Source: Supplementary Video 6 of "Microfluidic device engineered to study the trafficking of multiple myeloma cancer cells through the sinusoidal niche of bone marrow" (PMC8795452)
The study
The authors build a microfluidic model of bone marrow. A flow (sinusoid) chamber lined with human endothelial cells (EA.hy926, "EC") is separated by a transparent polyester membrane with 10 µm pores from a stroma chamber holding HS-5 stromal cells and MM.1S human multiple myeloma cells in collagen. They study how myeloma cells behave in it and what happens to the endothelium.

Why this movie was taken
It is an enlarged time-lapse of one area, (iv), of Supplementary Video 2, which covers 4 h with the chemokine CXCL12 added to the sinusoid medium. In Video 2, EC were prelabelled green (CMFDA) and HS-5 red (CMTPX); MM.1S were unstained. The frames here look greyscale. The red arrow marks an MM.1S cell (per the Video 2 legend); the green arrow is labelled EC. The membrane is in this region, but its pores are not labelled. Frame interval, exact time span and scale are not stated; no clock is printed.

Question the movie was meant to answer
What does the arrowed MM.1S cell do over time relative to the membrane and the endothelial layer?

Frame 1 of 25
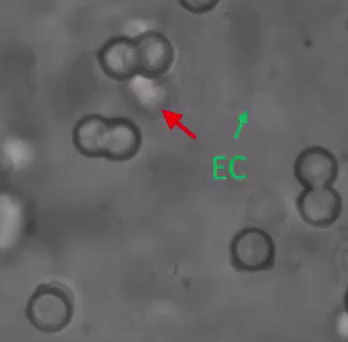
This model recreates the marrow exit route: myeloma cells and HS-5 stromal cells sit in collagen on one side of a porous membrane, and an endothelial layer lines the sinusoid channel on the other. In marrow, stromal CXCL12 acting through CXCR4 helps hold myeloma cells in the niche. Here CXCL12 is supplied from the sinusoid side, so a responsive MM.1S cell should be drawn toward the vessel. To get there it must find an opening, squeeze through and pass the endothelium.

The openings are the sharp, dark-rimmed circles, which the companion movies label as pores. Some overlap in pairs, as randomly etched pores often do. Taking each as 10 µm wide, the arrowed cell is about 12 µm across in the wider view (Supplementary Video 2), so it would have to deform only modestly to enter.

At the start, the arrowed MM.1S cell lies against the edge of one fused pore pair. It is blurred here while the rims are sharp; in the wider view it is sharp while the pores are blurred. Most of its body therefore lies off the membrane plane, probably on the stromal side, because there it sits against the margin of a CMTPX-labelled HS-5 cell that overlaps this pore pair. The bright patch across the pair matches a separate angular body on the same HS-5 margin. The endothelial borders barely show, so whether the layer is intact cannot be judged.

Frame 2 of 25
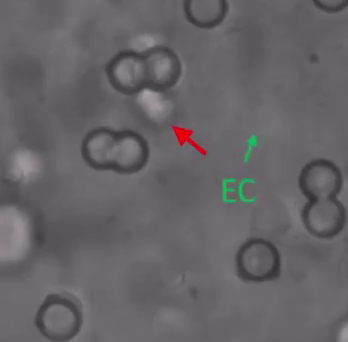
The arrowed MM.1S cell holds its place beside the fused pore pair and makes no visible advance into it. The whole field shifts, but the cell and pores move together, so this is stage or image drift, not migration. The cell keeps its two-lobed outline, with the brighter lobe against the notch where the two pores meet, and the bright patch on the pair's far side also stays put. The pores show no clear new cell material inside them.

The wider view's clock puts 10 min between frames, long enough for a freely crawling amoeboid cell to move detectably, so this one is probably held. Its neighbour is a likely anchor: in other work MM.1S cells adhere strongly to HS-5 cells, partly through CXCL12γ displayed on the stromal surface (PMC7802348). It could also be gripping the membrane or collagen, or have part of its body already at the pore. There is no sign yet of a response to the added CXCL12. The endothelial layer shows no discernible gap or retraction, though its borders remain too faint to judge.

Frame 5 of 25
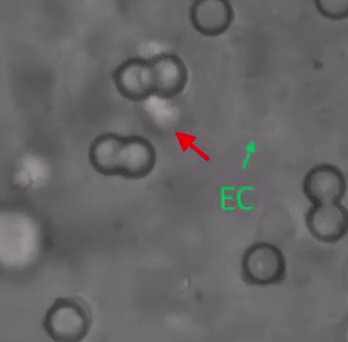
The arrowed MM.1S cell is still anchored at the notch of the fused pore pair 40 min into the recording, with no net advance toward or through it. Its outline wavers slightly, but its contact with the rim stays fixed while the whole field drifts. A cell held this way for so long is probably adhering to the HS-5 margin, membrane or matrix, or already has part of its body hidden at another depth.

Inside that pore pair, a lens-shaped band near the overlap, present from the start, is a little clearer. It could be a thin cell process entering the pore, but the neighbouring pore pair also changes its inner shading, so a slight focus shift explains it at least as well.

An unlabelled bright cell farther off seems to gain a small knob on one side. In the wider view, focused on that cell's own level, it stays smooth and round, so the knob is probably defocus or something beneath the cell rather than a bleb, and the cell does not travel. The endothelium shows no discernible gap.

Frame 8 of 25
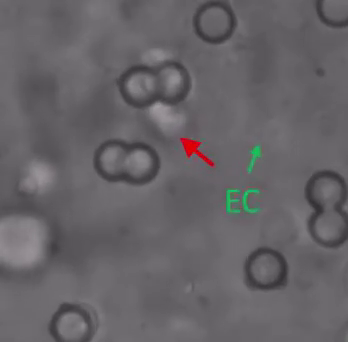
The arrowed MM.1S cell stays attached at the notch of the fused pore pair, with no net migration through the membrane. The lobe farthest from the rim looks slightly broader, while the bright part stays pressed against the pore edge. That fits a cell adjusting its cortex around a fixed contact, but the change is too small to call protrusion or spreading.

The band inside that pore pair persists and now reads as a short oblique edge. It does not connect visibly to the arrowed cell or lengthen, and shading also shifts in the neighbouring pair, where no cell is at the rim, so it could be a cell process, a membrane feature or a focus effect. Entry is not shown.

The more distant cell keeps its knob for at least 30 min. Blebs grow within tens of seconds and are usually pulled back soon after (PMC9337749), and in the wider view this cell's outline is smooth, so the knob is not a bleb. The endothelium shows no visible opening.

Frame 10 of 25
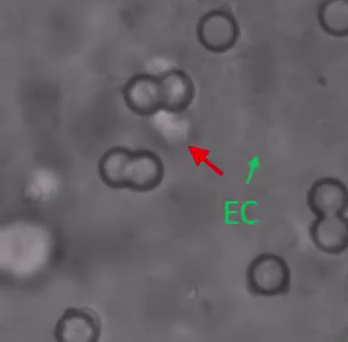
The arrowed MM.1S cell remains docked at the notch of the fused pore pair after 90 min and still does not enter visibly. Its brighter end keeps the same contact with the rim as cell and pores drift together. The outer end keeps a shallow indentation beside a rounded shoulder, with no sustained extension. In the wider view it still has a sharp outline against the HS-5 margin. A cell that holds both its contact and its shape is probably adherent rather than crawling. A CXCL12 response could still be under way without movement, since CXCL12 also regulates myeloma cell adhesion through CXCR4 (PMC7802348), but nothing here reports that signalling.

The oblique band inside the pore has become fainter instead of lengthening or joining the cell, while shading in the neighbouring pair also shifts. A small focus change or a fixed membrane feature fits it better than a cell process.

The distant round cell is unchanged in any clear way. No endothelial gap is discernible.

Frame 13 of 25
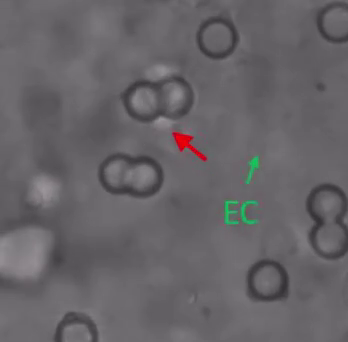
The arrowed MM.1S cell has abruptly lost its outer lobe from view, leaving only a small bright cap at the notch of the fused pore pair. Frame 11 repeats frame 10, so here the loss is only placed between frames 10 and 12. The wider view, focused nearer the cell, shows the sharp outline breaking up within one 10-min step, between 1 h 30 and 1 h 40; a faint ghost of it fades by 2 h, leaving granular material at the HS-5 margin. Loss in both focal planes makes a focus change unlikely. The cap is unchanged between frames 12 and 13.

The body has probably been drawn into or through the opening, perhaps pushed by actomyosin contraction. Two other arrowed cells at pores in the companion movies also vanish from the membrane face within one 10-min step. The pores here do not change in brightness, but that is weak evidence against entry, since one of those other pores barely changed as its cell disappeared. The granular trace also leaves room for the cell rounding off, breaking up or slipping along the HS-5 cell.

The large neighbour, labelled MM.1S in the wider view, turns from round to angular by frame 13. The endothelium shows no visible gap.

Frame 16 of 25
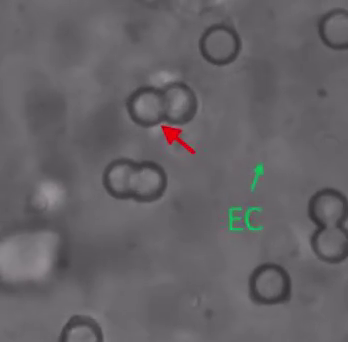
The arrowed MM.1S cell now leaves only a compact pale trace on its side of the pore pair. From frame 14 the relocated arrow covers the notch, so the fate of the cap there cannot be followed. Beside it, about 3 µm along the rim of one pore, the trace is brighter than that spot was at frame 13 and then stays steady to frame 16. In the wider view a rounded body about 4 to 5 µm across becomes distinct at the same spot from frame 14, off the edge of the HS-5 cell. Some cell material has therefore rounded up or become exposed at the pore rim within one 10-min step.

This could be the tail of a cell whose main part is in the opening, or a fragment left by a cell that broke up or moved away. In other confined migrating cells the nucleus is often the slow step and the thin rear follows. Arrival on the other side is not shown, the far-side patch persists without growing, and CXCL12 guidance is only inferred.

The large MM.1S neighbour stays in place but develops a more uneven upper edge, suggesting continued cortical reshaping. The endothelium shows no discernible gap, although a small opening could escape detection here.

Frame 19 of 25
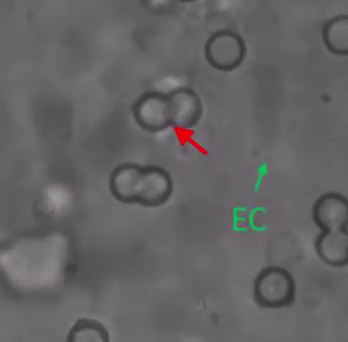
The arrowed MM.1S cell's remnant persists outside the opening, so complete passage is not shown. The pale trace beside the notch of the fused pore pair keeps its place and brightness while the arrow shifts slightly and uncovers more of it. It could be a tethered rear: extravasating neutrophils, for example, can have the uropod held at the vessel wall after the front has advanced (PMC10431918). A fragment left by detachment or break-up would look similar, and granular material still lies beside the HS-5 margin in the wider view.

Arrival on the other side remains unseen. The far-side patch keeps its place with no clear gain in size, and the streak inside the pore does not advance. Shading also changes in the neighbouring pore pair, which has no visible cell at its rim, so shading alone is poor evidence of entry.

The large MM.1S neighbour goes from blocky to notched to polygonal without leaving its site, consistent with cortical remodelling around fixed adhesions, although drift also brings more of it into view. The endothelium shows no discernible gap.

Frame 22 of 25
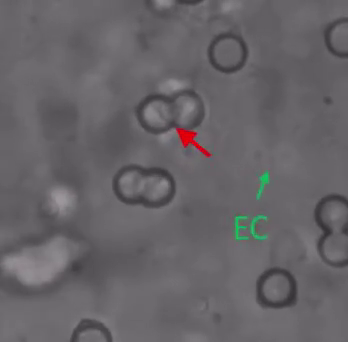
The arrowed MM.1S cell's pale remnant still sits beside the notch of the fused pore pair, neither withdrawn nor enlarged. Such persistence, now well over an hour, fits a tethered rear or an adherent fragment better than a trailing end still being pulled through. A faint line appears inside one pore of the pair in the latest frame, but inner shading also shifts in the neighbouring pair, so it is not evidence of a cell emerging.

The clearest activity is in the large neighbouring cell, which first widens toward the pores, then loses bulk along its lower margin and becomes an oblique, elongated body. A faint extension now projects from its pore-facing end, and in the wider view it reaches onto a CMFDA-labelled endothelial cell lying against that end. The cell may be extending along this contact by actin-driven protrusion with contraction along its flank, although rotation or a change in depth could contribute. It is labelled MM.1S in the wider view and carries no CMTPX, so it is not an HS-5 cell. At over 20 µm across, if the pores are 10 µm, it is either an unusually large myeloma cell or a tight cluster. The endothelium shows no discernible gap.

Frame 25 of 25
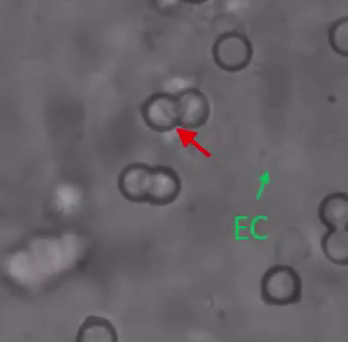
The arrowed MM.1S cell ends the movie, at 4 h, as a pale remnant beside the notch of the fused pore pair, without shrinking, regrowing or shifting relative to the rim. The main change was therefore the loss of its body between frames 10 and 12, after which a compact remnant settled at the pore edge. That fits a cell drawing most of its body into the pore while a tethered rear stays behind, but detachment or break-up is not excluded. Emergence on the far side and crossing of the endothelium are never seen, and no endothelial gap is discernible.

The large MM.1S neighbour keeps remodelling, going from oblique to broad with two bright lobes, then compact with a lower tip, then elongated and ridged. In the wider view its pore-facing end pushes out a rounded knob over the adjoining endothelial cell in frames 23 and 24, which is drawn back into the body by frame 25. Such repeated extension and withdrawal, without travel, fits a cell probing its endothelial contact, undirected contractions, or jostling in a cluster, and is not sustained polarisation. The smaller round cell beside it barely changes, making a field-wide focus shift an unlikely explanation.

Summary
Myeloma cells and HS-5 stromal cells sit in collagen on one side of a porous membrane, with endothelium on the sinusoid side. CXCL12 supplied from the sinusoid should draw CXCR4-bearing myeloma cells toward the vessel, but a cell must adhere at a pore, deform through it and pass the endothelium. The parent recording (Supplementary Video 2) carries a clock, and shape changes match it frame for frame: frames are 10 min apart and span 4 h.

The arrowed MM.1S cell, about 12 µm across, was docked at the notch of a fused pore pair and against an HS-5 cell from frame 1 through frame 10, with only slight changes in outline. Frame 11 repeats frame 10. By frame 12 its outer lobe had vanished, leaving a small cap at the rim; the parent recording places the loss between 1 h 30 and 1 h 40. From frame 14 a compact pale remnant lay about 3 µm along the pore rim and stayed there, unchanged, to frame 25. This is probably a cell drawing most of its body into the pore, though detachment or break-up fits too. A large MM.1S neighbour repeatedly changed shape without leaving its site. The endothelium showed no discernible gap.

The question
The movie answers this partly. It clearly shows that the arrowed cell stays against the pore rim (frames 1 to 10), then loses most of its visible body (by frame 12), and that a small remnant persists at the rim (frames 14 to 25). The authors describe it as transmigrating through a membrane hole. Entry is a likely reading, because the body disappears from two focal planes, the last visible material lies at the rim, and two other arrowed cells at pores vanish just as quickly. It is not demonstrated. The pores never clearly fill, although one of those other pores barely changed in brightness as its cell vanished, so this test is weak. Granular material remains where the cell was, which break-up or slipping along the HS-5 cell could also leave. Emergence and crossing of the endothelium are not seen. Without a CXCL12-free control, the chemokine's role cannot be judged.

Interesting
The cell waited at the rim for 90 min, then lost its body within about 10 min. In other work MM.1S cells adhere strongly to HS-5 cells through stromal CXCL12γ (PMC7802348), so release from the stromal cell, followed by rapid contraction, is one possibility. The abruptness is well supported, the mechanism a guess. Faster confocal imaging with membrane, nuclear and death markers, with and without a myosin II or ROCK inhibitor, would separate entry from detachment and break-up.

A compact remnant persisted at the rim for the last two hours. It could be a tethered rear or an adherent fragment. The bright patch across the same pore pair matches a separate body on the HS-5 margin. Confidence in the remnant's identity is low. Membrane-labelled z-stacks would show continuity with material in the pore, and blocking VLA-4 would test whether adhesion holds it.

The large neighbour went from rounded to angular (frames 12 to 13), then elongated and ridged by frame 25, without migrating. It is labelled MM.1S in the parent recording and carries no CMTPX, but at over 20 µm it may be a cluster. In frames 22 to 24 it extended onto an adjoining CMFDA-labelled endothelial cell, then withdrew. Confidence in the reshaping is high; whether it is one cell or several, and whether it was probing the endothelium, is uncertain. A nuclear stain and z-stacks would tell.

